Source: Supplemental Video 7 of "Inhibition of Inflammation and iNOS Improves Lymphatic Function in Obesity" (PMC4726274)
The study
The authors feed male C57BL/6 mice a normal or a high fat diet for 8–10 weeks and test how obesity, local T cell inhibition (topical tacrolimus) and an inhibitor of inducible nitric oxide synthase (1400W) bear on lymphatic vessels.

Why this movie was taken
It belongs to a set of four (lean or obese, vehicle or 1400W). From the order in the legend this is the obese control, given PBS by intraperitoneal injection for 10 days; nothing in the frames confirms the group. Near-infrared imaging of the hindlimb of a living mouse under isoflurane. White signal is indocyanine green, a dye that binds albumin and is taken up by lymphatic vessels; it was injected into the skin of the right distal hind paw, and the injection site is at the top right. Imaging began 20 min after injection: one image every 8 s for 30 min, condensed to about 30 s. Only the last 20 min were used for counting, because positioning the animal stimulates the vessels. No scale given.

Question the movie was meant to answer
Does the dye signal in the collecting lymphatic vessels fluctuate over time, where, and how often?

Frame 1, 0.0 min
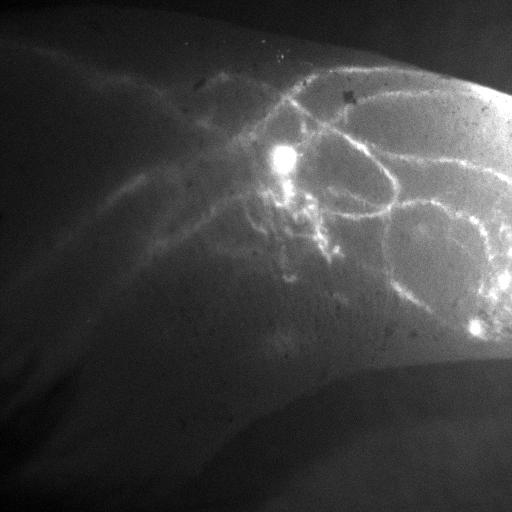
The lymphatic collectors of this hindlimb have already taken up the injected dye and carried it well away from the paw: about 20 min after injection, several bright vessels run from the injection side, branch and join, and fainter ones continue beyond them. Tissue fluid and albumin, here with bound indocyanine green, enter thin initial lymphatics and drain into collectors. These are chains of valved segments whose muscle cells depolarise and contract spontaneously, pushing lymph in boluses toward the nodes. Each contraction should appear as a rise and fall of dye signal at a fixed point.

In other work, rhythmic endothelial nitric oxide helps collectors relax and refill, while inducible synthase in nearby inflammatory cells floods the wall with nitric oxide and weakens pumping. The obese 1400W comparison tests that idea; this animal is probably the untreated obese control.

The compact, very bright body where vessels converge is probably the popliteal node. The tortuous, fine network beside it looks more like small dermal lymphatics or collaterals than straight collectors, possibly dye backing up from them. Uneven, beaded signal along some collectors could mark lymph filling between valves, or merely vessel depth. The collectors are filled, but a single frame cannot show whether they are pumping, and the vessels may still be reacting to positioning.

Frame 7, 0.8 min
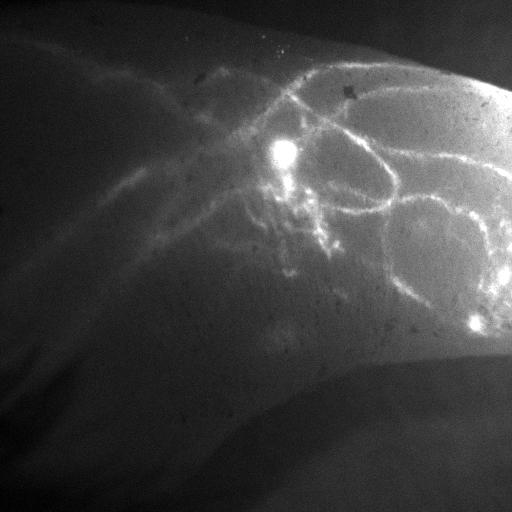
The collectors hold their dye without any clear pumping stroke over these 48 seconds: the main branching vessels, the probable popliteal node and the tortuous network beside it stay filled, and no bolus can be followed along a segment. Only the paw-side branch nearest the upper skin edge clearly weakens, by about a sixth. It fades without recovering, so it looks less like a stroke than like falling dye supply or a change in depth. The beaded spots stay at the same places on the vessel walls. That fits lymph standing between valves or fixed differences in depth better than packets on the move, though it doesn't decide between the first two.

The whole limb shifts slightly as one piece, probably from settling or muscle relaxation under anaesthesia. This matters because a fixed measuring point could slide off a vessel and mimic a contraction.

The quiet could mean weak or infrequent contractions, as reported in obese mice (PMC3979858), but steady flow, or strokes too small or brief to catch at one image every 8 seconds, would look similar. This stretch also precedes the counted period, so it says little about the vessels' resting rhythm.

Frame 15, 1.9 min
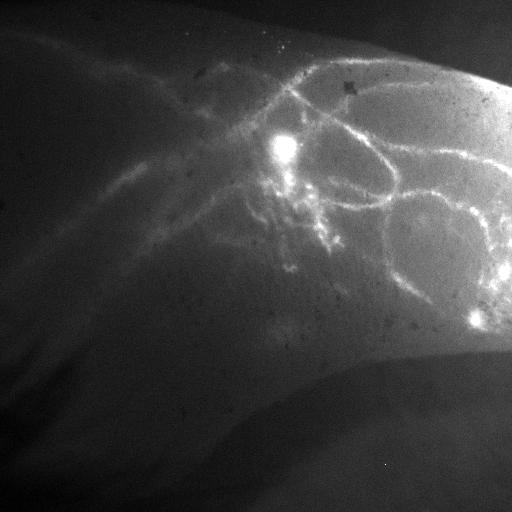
The collectors still show no convincing pumping stroke. Over this further minute the loop beside the probable popliteal node, the branches arriving from the paw side and the fainter vessels beyond keep nearly the same dye signal, with differences no larger than the frame-to-frame flicker. The beads again keep their places along the vessels. Almost two minutes without a visible bolus makes frequent, strong emptying of these segments less likely. Weak strokes or steady flow, with dye entering as fast as it leaves, remain possible, and so does nearly standing lymph. Isoflurane is known to depress lymphatic contraction, so quiet vessels cannot be put down to obesity alone.

The node's core is too bright to register additional dye, so its constancy does not show that delivery has stopped.

The limb keeps drifting slowly in one direction, with vessels and skin edge moving together. That fits continued settling of the leg rather than vessel contraction.

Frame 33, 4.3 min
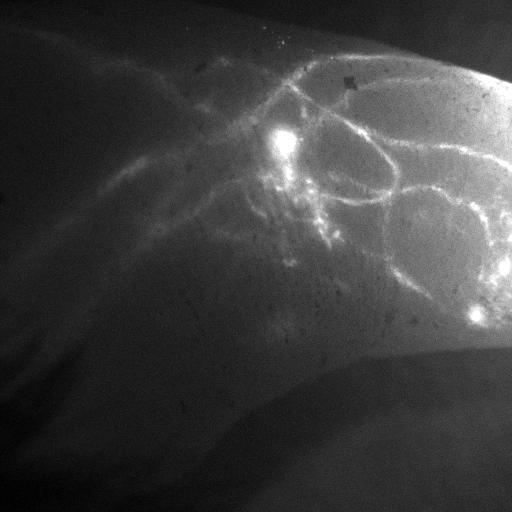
The collecting system has begun to pump, on its paw side. The lower branch from the paw and the short vessel that continues from it toward the tortuous network empty together for one image, first at 3.6 minutes and again at 4.3, and the short vessel loses about half its dye signal or more each time. Most of the signal is back about 8 seconds after the first loss. Lymphatic muscle has probably squeezed this continuous route and let it refill. The change is confined to one route while its neighbours hold their dye, which neither the leg's slow drift nor a general loss of signal would produce.

The first stroke seems to send lymph onward. A slight rise in dye appears in the loop's lower limb at 3.8 minutes, in its outer limb at 3.9 and just past the upper junction at 4.0, as a small packet moving through the loop would. The loop's outer limb has also become fainter overall, by about a sixth since 1.9 minutes, so less dye may be standing in it.

The tissue between the collectors keeps its diffuse glow, with no spreading halo along the vessel walls. Collectors in obese and diabetic mice have been reported to leak (PMC8931217), but no new leak is visible here. The other collectors still show no stroke.

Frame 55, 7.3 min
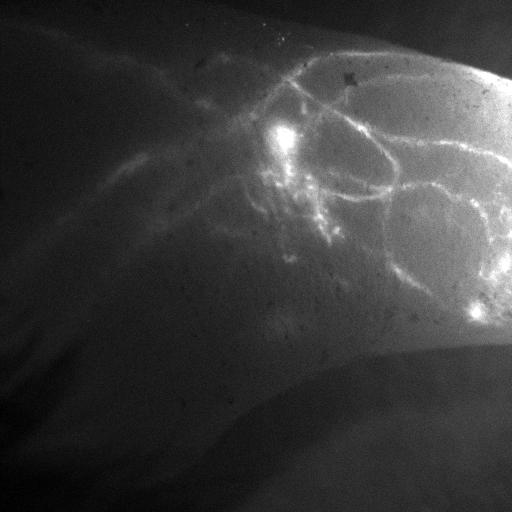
The lower paw-side branch and the short vessel leading from it toward the network are now pumping repeatedly. They empty together at about 5.7, 6.3 and 6.9 minutes, and the short vessel also empties at 4.8, so strokes come roughly every 0.5 to 0.8 minutes. The paw-side part of the branch empties alone at 5.4, which suggests that neighbouring segments can contract separately.

Most of these strokes are followed within about 8 seconds by a rise in dye in the loop's lower limb, and the rise then appears in the outer limb and past the upper junction. This is the bolus movement missing earlier. Lymph probably enters the network beside the node and returns through the lower limb, although the connection itself cannot be seen.

The fainter vessel running alongside the collector toward the body also begins to contract. It loses almost half its dye at 5.7 minutes and again at 7.1, so it is only partly refilled at 7.3. The collector toward the body behaves differently, dimming gradually by about a fifth without emptying, which fits falling supply or a change in depth. The stretch past the upper junction becomes fainter overall while packets cross it, and the middle branch from the paw stays filled. Pumping is therefore local and follows a different timing in each vessel.

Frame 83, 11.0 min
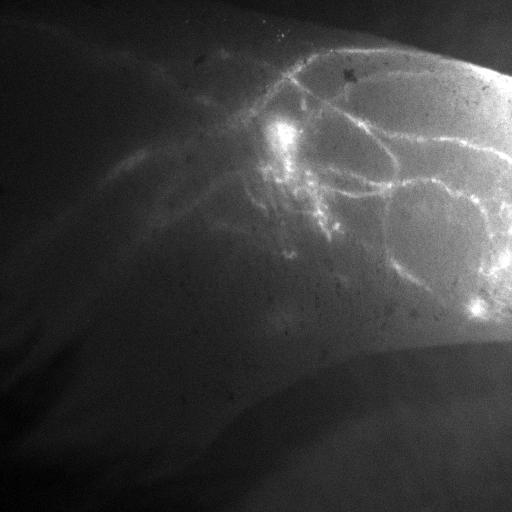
Pumping now spreads to the collector leading toward the body. Filled until 8.7 minutes, it loses half its dye by 8.9, refills over the next 40 to 50 seconds and empties again at 10.5. Loss within one 8-second image followed by slower recovery is what a contraction and refilling would give.

The 10.5-minute stroke involves a chain of vessels. The uppermost paw-side branch, the trunk rising over the probable node and the collector toward the body all dim in the same image, then recover. A similar group dims between 8.6 and 9.0. Muscle along this route may be coupled, with excitation spreading between segments faster than the images can resolve.

The lower branch and short vessel continue at their own pace, emptying at 7.4, 8.1, 8.7, 9.4 and 10.1 minutes, about every 0.7 minutes. Packets of dye follow into the loop and past the upper junction. The stretch past that junction therefore rises and falls as packets cross it, and the fainter loop limb at 11.0 fits the trough behind one. Its average signal keeps declining. The vessel alongside the body-ward collector also dips several times.

The counted period begins at about 10 minutes. The lower branch has a fairly steady rhythm, while the collector toward the body has only started.

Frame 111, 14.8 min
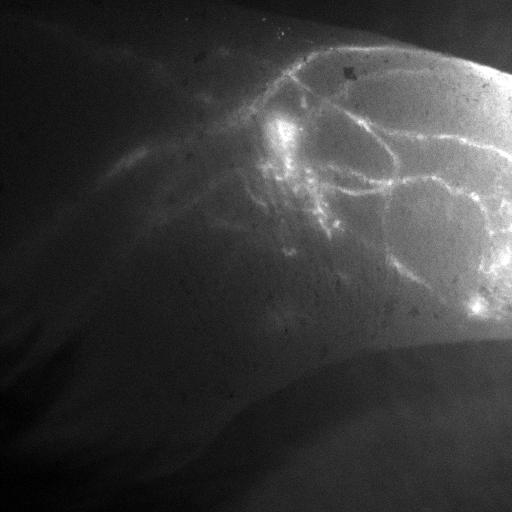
The collector toward the body now empties repeatedly. It loses about two thirds of its dye at 11.8, 12.4 and 14.1 minutes and regains most of it within about 30 seconds each time, while the surrounding tissue keeps its glow. Intermittent contraction of its muscle, followed by refilling from upstream, is the likeliest cause. The intervals of 0.5 and 1.8 minutes show that the pacing is uneven.

The lower paw-side branch and short vessel empty together at 11.6 minutes. After that the short vessel stays filled, and emptying is mainly confined to the branch, strongest in its paw-side part, at about 12.4, 13.3 and 14.1. The segment nearer the network may have stopped contracting, or its strokes may have become too weak to show.

Packets still travel through the loop. One crosses the stretch past the upper junction at 12.4 minutes and another at 14.0, each after passing the loop's lower and outer limbs. The faint, almost broken middle of that stretch at 14.8 is the trough behind the second packet, so sustained narrowing isn't needed to explain it.

The fainter vessel alongside the body-ward collector dips at 11.4, 12.5 and 14.0, close to but not together with the strokes beside it. The two outflow routes probably have separate pacemakers.

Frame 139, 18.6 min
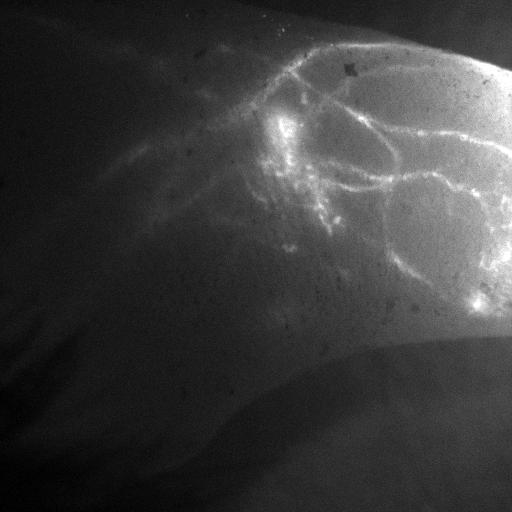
The collector toward the body is pumping fairly steadily, with strokes at 15.7, 17.1 and 18.4 minutes. Each removes 60 to 70 per cent of its dye and is largely reversed within half a minute. Its dimness at 18.6 is the refilling that follows the last stroke and need not mean reduced delivery or a change in depth. At about 1.3 to 1.6 minutes apart, these strokes are the nearest this vessel has come to a rhythm.

The stretch past the upper junction gains and loses dye because packets cross it at about 15.2, 16.0 and 17.4 minutes. Each packet is seen first in the loop's lower limb, then in its outer limb about 20 seconds later, and then past the junction. This order shows the direction of movement and explains why the outer limb can look faint as the next stretch fills. Passage through the whole loop now takes about 50 to 60 seconds, against about half a minute in the first third of the movie, so lymph may be moving more slowly.

The lower paw-side branch shows one weak stroke at 15.1 and is otherwise filled, so what launches these packets is no longer visible. The vessel alongside the body-ward collector dips at 14.9 and 16.1. The uppermost and middle paw-side branches stay filled.

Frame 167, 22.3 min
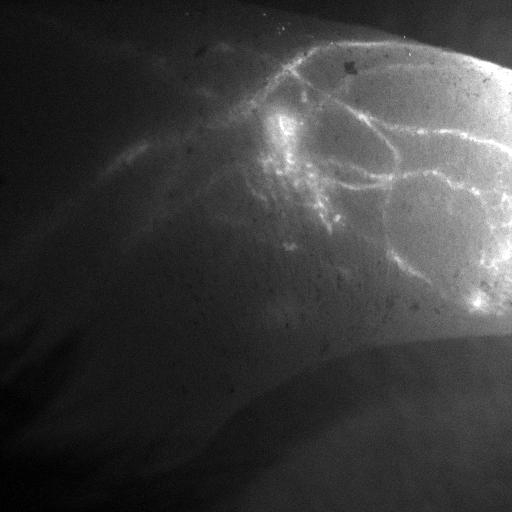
The collector toward the body refills from the stroke just before 18.6 minutes, then contracts twice more. It is nearly full by 18.8, loses more than half its dye at 19.6, fills again by about 20.0, empties at 21.4 and is bright from about 21.8 to 22.3. The strokes stay about 1.2 to 1.8 minutes apart. The emptying is abrupt and the refilling gradual, so intermittent contraction explains this better than a changing balance between two outflow routes.

The fainter vessel alongside loses dye at 19.0 and again at 21.1, before its neighbour each time. Both routes therefore transport lymph in pulses, and their differing brightness at any moment mostly reflects where each is in its own cycle.

Packets continue through the loop. They cross the stretch past the upper junction at about 18.7, 20.6 and 21.9 minutes, after passing the outer limb, so the thinner line at 22.3 follows a packet that has just gone by. These packets don't line up consistently with strokes in the collector toward the body, which gives no support for one driving the other.

The paw-side part of the lower branch empties once, at 19.0, and refills within about 16 seconds. The uppermost and middle branches keep their dye.

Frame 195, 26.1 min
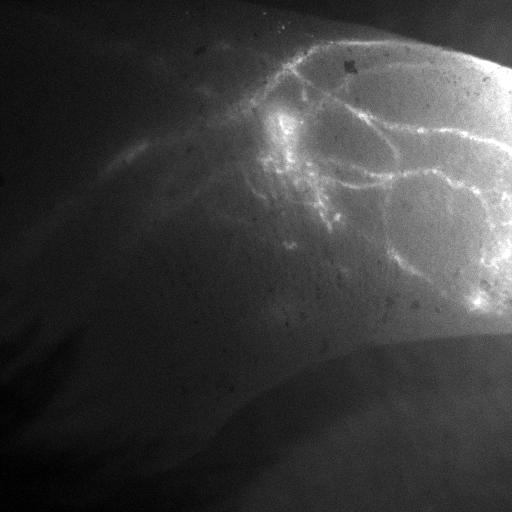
The collector toward the body contracts once and then rests for more than three minutes. It is full until 22.7 minutes, loses over three quarters of its dye by 22.9, regains half by 23.0 and is full again by about 23.3. From then until 26.1 its signal hardly changes, so the vessel stands filled without a visible stroke. The emptying takes a single image and the refilling about 24 seconds, while the leg barely moves. Contraction of its muscle probably expels the lymph, although a brief fall in inflow would look similar. A full vessel that doesn't contract suggests that filling alone doesn't set the timing.

The fainter vessel alongside continues to pulse, with dips at 22.5, 24.0 and 25.7 minutes, so its neighbour's pause isn't a general arrest.

The loop's packets are weaker. One crosses the stretch past the upper junction at 23.0, and another reaches the loop's outer limb at 25.6, with only faint changes between. They also take longer to pass, about a minute from the lower limb to just past the junction. Falling dye supply would weaken them, but slower passage suggests that flow through the loop is slowing too. The paw-side branches show no abrupt emptying.

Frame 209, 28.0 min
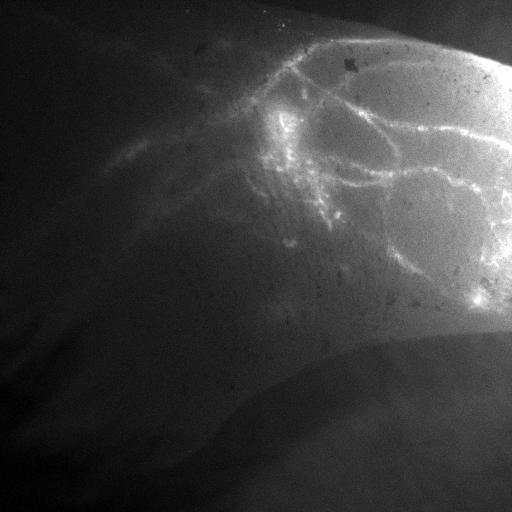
The collector toward the body resumes pumping after its pause. Its segment is full at 26.1 minutes, loses about three quarters of its dye by 26.2, is half refilled at 26.4 and is full again by about 26.6 to 26.8. It empties a second time at 27.7, stays low for two images and is mostly refilled at 28.0. Each loss appears within one 8-second image and recovers over about 16 to 30 seconds while the leg hardly moves, so drift cannot explain two reversals. Lymphatic muscle probably squeezes this segment and lymph then refills it, although brief interruptions of inflow remain possible.

These strokes lie 1.5 minutes apart, close to the usual spacing of the earlier ones, so the long pause looks like missed beats in an irregular rhythm.

The fainter parallel vessel dips at 27.0, between its neighbour's two strokes, and is filled at 28.0. The two outflow routes continue to contract at different times.

A slow, weak packet moves from the loop's lower limb at about 26.9 to its outer limb by 27.6. The stretch past the upper junction changes little, and no cycle there matches the downstream strokes, so coordination between them gains no support. The uppermost and middle paw-side branches stay filled.

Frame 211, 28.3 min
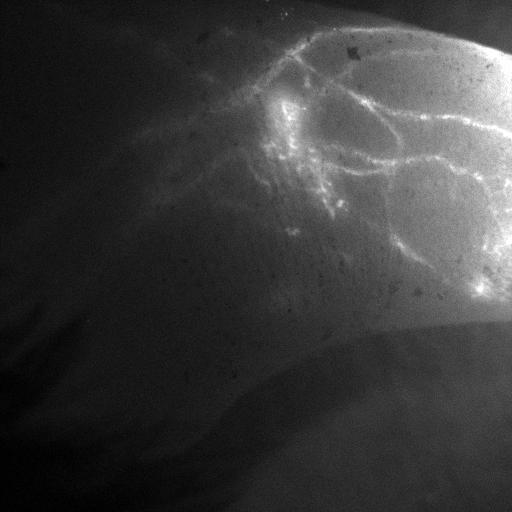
The leg moves abruptly between 28.0 and 28.3 minutes, unlike the slow drift before. The skin edge and vessels shift together, and the collectors appear doubled at 28.1 minutes because that image holds both positions. A skeletal muscle twitch as anaesthesia lightens, or a deep breath, could do this.

The collector leading toward the body has lost most of its dye signal across this movement, while the loop, the paw-side branches and the fainter parallel vessel remain filled in their new places. Its muscle may have contracted again. Alternatively, moving tissue may have squeezed lymph out passively, or the segment may now lie deeper. Unlike the dips at 26.2 and 27.7 minutes, this one cannot be counted safely as a spontaneous stroke. It comes only about 0.5 minutes after the last one, much sooner than this vessel's usual 1.5 minutes, although a spacing that short occurred once before, at about 12 minutes.

Positioning stimulates these vessels, so any pumping after this movement may not reflect their resting rhythm.

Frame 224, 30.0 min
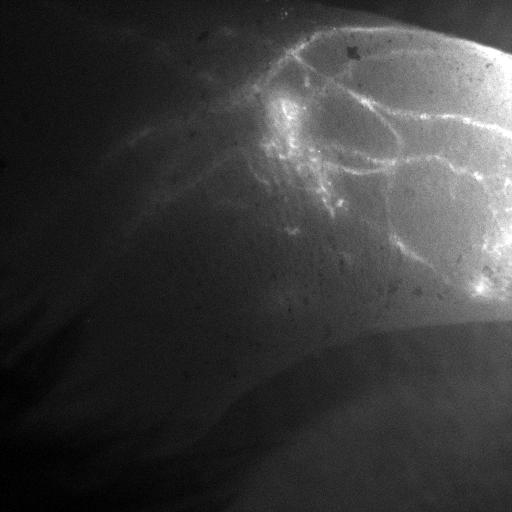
The collector leading toward the body refills quickly after the leg's movement, holds its lymph for over a minute, then empties again. Its segment is nearly invisible at 28.3 minutes, partly refilled at 28.4 and bright by 28.5. It stays filled until 29.7, loses about three quarters of its dye by 29.9 and is already beginning to refill at 30.0. Because the leg stays in its new position, this refill argues against my suggestion that the segment had simply moved deeper. The last stroke is as deep as those before the movement, so the disturbance has not stopped the pumping.

The parallel vessel loses half its dye at 28.7 and has refilled by about 29.1, while its neighbour stays full, so the two outflow routes again empty at different times. The stretch past the upper junction hardly changes, and no clear packet crosses it.

Contraction and refilling remain the likeliest cause, with changing inflow possible. Leaving out the loss during the leg's movement, this collector has emptied 13 times since counting began at 10 minutes, about 0.65 times a minute. The usual interval is about 1.5 minutes, but it varies from 0.5 to 3.4. This describes one segment, and one animal cannot show obesity's effect.

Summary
Collecting lymphatics drain albumin-bound dye from the paw skin toward the node and body; their valved segments are known to contract spontaneously and refill. The collectors are filled at 0.0 min and show no stroke until 3.6. From 3.6 to 11.6 min the lower paw-side branch and a short vessel continuing toward the network empty repeatedly, usually about every 0.7 min, and packets of dye follow through the loop and past the upper junction. The fainter vessel alongside the collector toward the body pulses from 5.7 min, and that collector from 8.9. The uppermost branch, rising trunk and collector toward the body empty together at 10.5. An abrupt leg movement at 28.0–28.3 min accompanies another dip, and pumping continues afterwards.

Each stroke in the collector toward the body removes half to three quarters of its dye within an image and refills over about 24 seconds. Muscle contraction probably causes this, but muscle is not imaged.

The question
The dye signal fluctuates clearly and locally. In the last 20 min the collector toward the body empties 13 times, excluding the dip during movement: 0.65 per minute, median interval 1.5 min, range 0.5–3.4. The parallel vessel pulses at other times. The lower branch and short vessel pump mostly before counting begins, with a few branch strokes later, and the middle paw-side branch shows no spontaneous cycle. The rate therefore depends on where it is measured; the same count also varied widely between sites in the lean control and the treated obese animal. Another study reports about 9 contractions a minute in lean and 4 in obese mice (PMC3979858), faster than one image every 8 seconds can resolve, so small quick strokes could be missed. This movie alone cannot show an effect of obesity.

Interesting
Dye packets travel through the loop from its lower limb to its outer limb and past the upper junction, and slow down: about 25 seconds from the lower limb to just past the junction before 12 min, and about a minute after 22. Until 11.6 min they follow strokes in the short vessel, so lymph may pass through the network and return by the lower limb. I am sure of the direction, unsure of the connection. Fluorescent beads and whole-mount staining of valves and muscle would test this.

The core of the probable node dims between 0.0 and 30.0 min, yet the summed signal around it falls only about 6 per cent. Dye may be spreading through its sinuses, or the node may be blurring as the leg drifts; early saturation hides how much dye leaves. Dissection of the node at set times would help.

The upper outflow vessels fade steadily by about half, without strokes, and the branch nearest the upper skin edge also weakens, mostly early. Falling dye supply, reduced lymph delivery or tilt could do this. A second tracer injection late in imaging could separate these.

